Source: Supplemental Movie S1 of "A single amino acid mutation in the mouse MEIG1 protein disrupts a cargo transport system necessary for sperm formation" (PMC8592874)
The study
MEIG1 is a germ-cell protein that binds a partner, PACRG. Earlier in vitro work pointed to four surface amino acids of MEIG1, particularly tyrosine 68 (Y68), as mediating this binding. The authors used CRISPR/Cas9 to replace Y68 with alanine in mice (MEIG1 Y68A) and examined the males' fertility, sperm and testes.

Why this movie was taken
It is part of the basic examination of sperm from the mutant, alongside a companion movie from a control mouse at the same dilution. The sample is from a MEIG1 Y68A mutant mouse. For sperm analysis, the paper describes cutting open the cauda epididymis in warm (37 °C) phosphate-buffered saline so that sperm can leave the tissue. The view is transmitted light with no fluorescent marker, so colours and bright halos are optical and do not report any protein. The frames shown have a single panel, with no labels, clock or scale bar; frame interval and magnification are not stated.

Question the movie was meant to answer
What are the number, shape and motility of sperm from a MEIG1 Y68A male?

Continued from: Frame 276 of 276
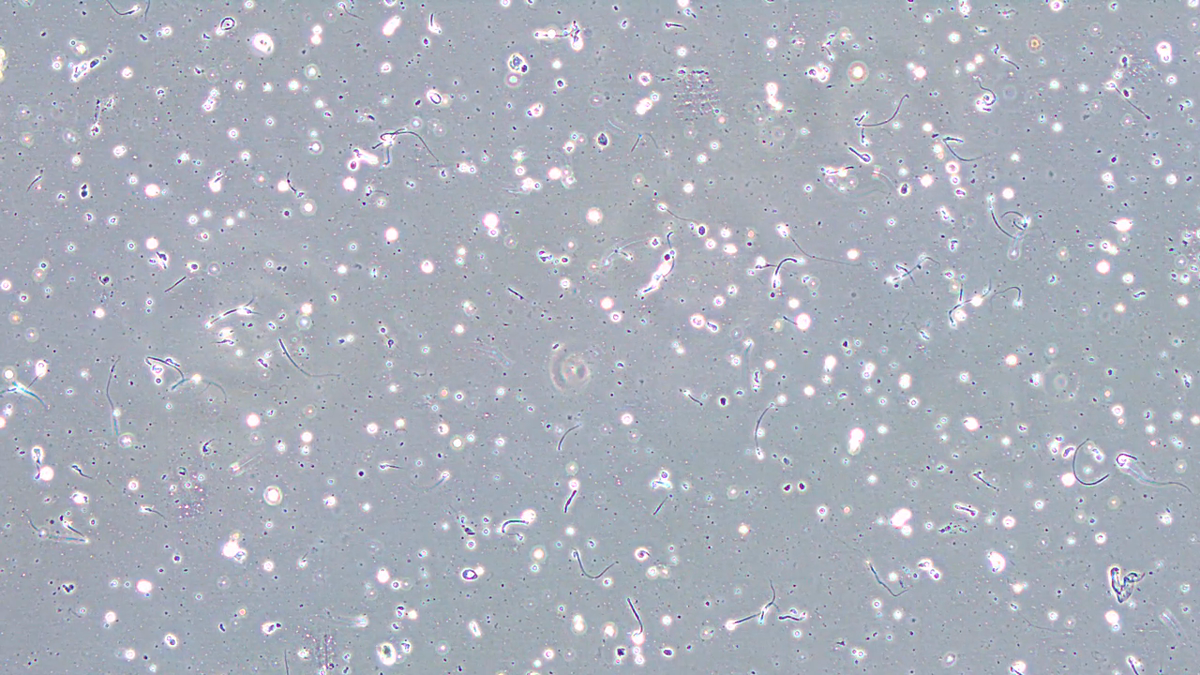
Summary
Mouse sperm swim when dynein motors bend an axoneme built in the testis. Earlier work places MEIG1 and PACRG at the spermatid manchette, where they are thought to help deliver tail-building cargo (PMC4352978). In this Y68A mutant, frame 1 already shows the likely outcome of failed spermiogenesis: sparse tailed cells, many with short, thick or kinked tails or rounded bright ends, among many round bodies. No frame through 276 shows a flagellar wave or a swimming cell.

What does move is moved by the fluid. From about frame 14, when the near-repeated opening images end, a slow flow carries small specks and about half of the round bodies in one shared direction, while the rest and many sperm stay fixed. Several loose sperm go with it. The curved sperm's bright end travels about four times its own width, at a steady pace and without swinging back; an arched sperm, a U-shaped tail and a thin long tail turn or shift; a pinned sperm folds at its bright end; and a short tail straightens by frame 237, then curves the other way by frame 272, as a stiff curved tail would when rolling over. These loose cells make no stroke, so sticking to the glass does not explain their immotility. Failed tail assembly is the probable cause, but death or ATP loss would look similar.

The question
The movie answers most of it. Number: tailed sperm are few, by eye about a third as many per field as in the companion recording. That recording's dense, hook-headed, beating sperm make it most likely the control, although its file carries the mutant caption. Shape: many cells have short, thick, kinked or coiled tails, and a minority have long, thin ones. I found no clear hooked head, whereas hooks are recognisable on a number of sperm in the companion. Motility: I saw no beat and no progression at any point. In the companion, roughly a third of tail segments changed shape or place within 30 frames, including many on cells stuck by the head, though a good part of its sperm were also still; none did so here. Very rare beating, or beating elsewhere in the sample, cannot be excluded. Loss of MEIG1–PACRG binding, and its causal role, are not shown. In yeast, Y68A weakened the binding strongly without abolishing it and left MEIG1 folded (PMC4698733).

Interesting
1. Round bodies far outnumber sperm (frames 1–276) and are several-fold more numerous than in the companion, so they probably accompany the mutant defect rather than ordinary dissection. They could be germ cells shed early from the testis, residual cytoplasm or epididymal droplets. Their abundance is clear; their identity is uncertain. DNA and acrosome staining, with testis and epididymis histology, would separate these.

2. Several tails end in a rounded, bright mass instead of a clear hooked head. This could be retained cytoplasm, meaning failed removal at spermiation, or a misshapen head or coiled tail tip. Loss of DNALI1, a partner of the MEIG1/PACRG complex, leaves both retained cytoplasm and abnormal heads (PMC10185345). My confidence is low to moderate, because halos hide edges. DNA and mitochondrial staining with scanning electron microscopy would distinguish them.

3. Tail length varies widely, yet even long tails do not beat. One possibility is that outgrowth succeeds while internal parts are missing: without MEIG1 or PACRG, SPAG16L, a central-apparatus protein needed for motility, fails to reach the manchette (PMC4698733, PMC4352978). The variation is clear; the cause is a guess. Electron microscopy of axonemes, viability staining, and adding ATP to demembranated sperm would separate faulty motors from dead or unpowered cells. Short tails may also be broken, so elongating spermatids should be measured in the testis.

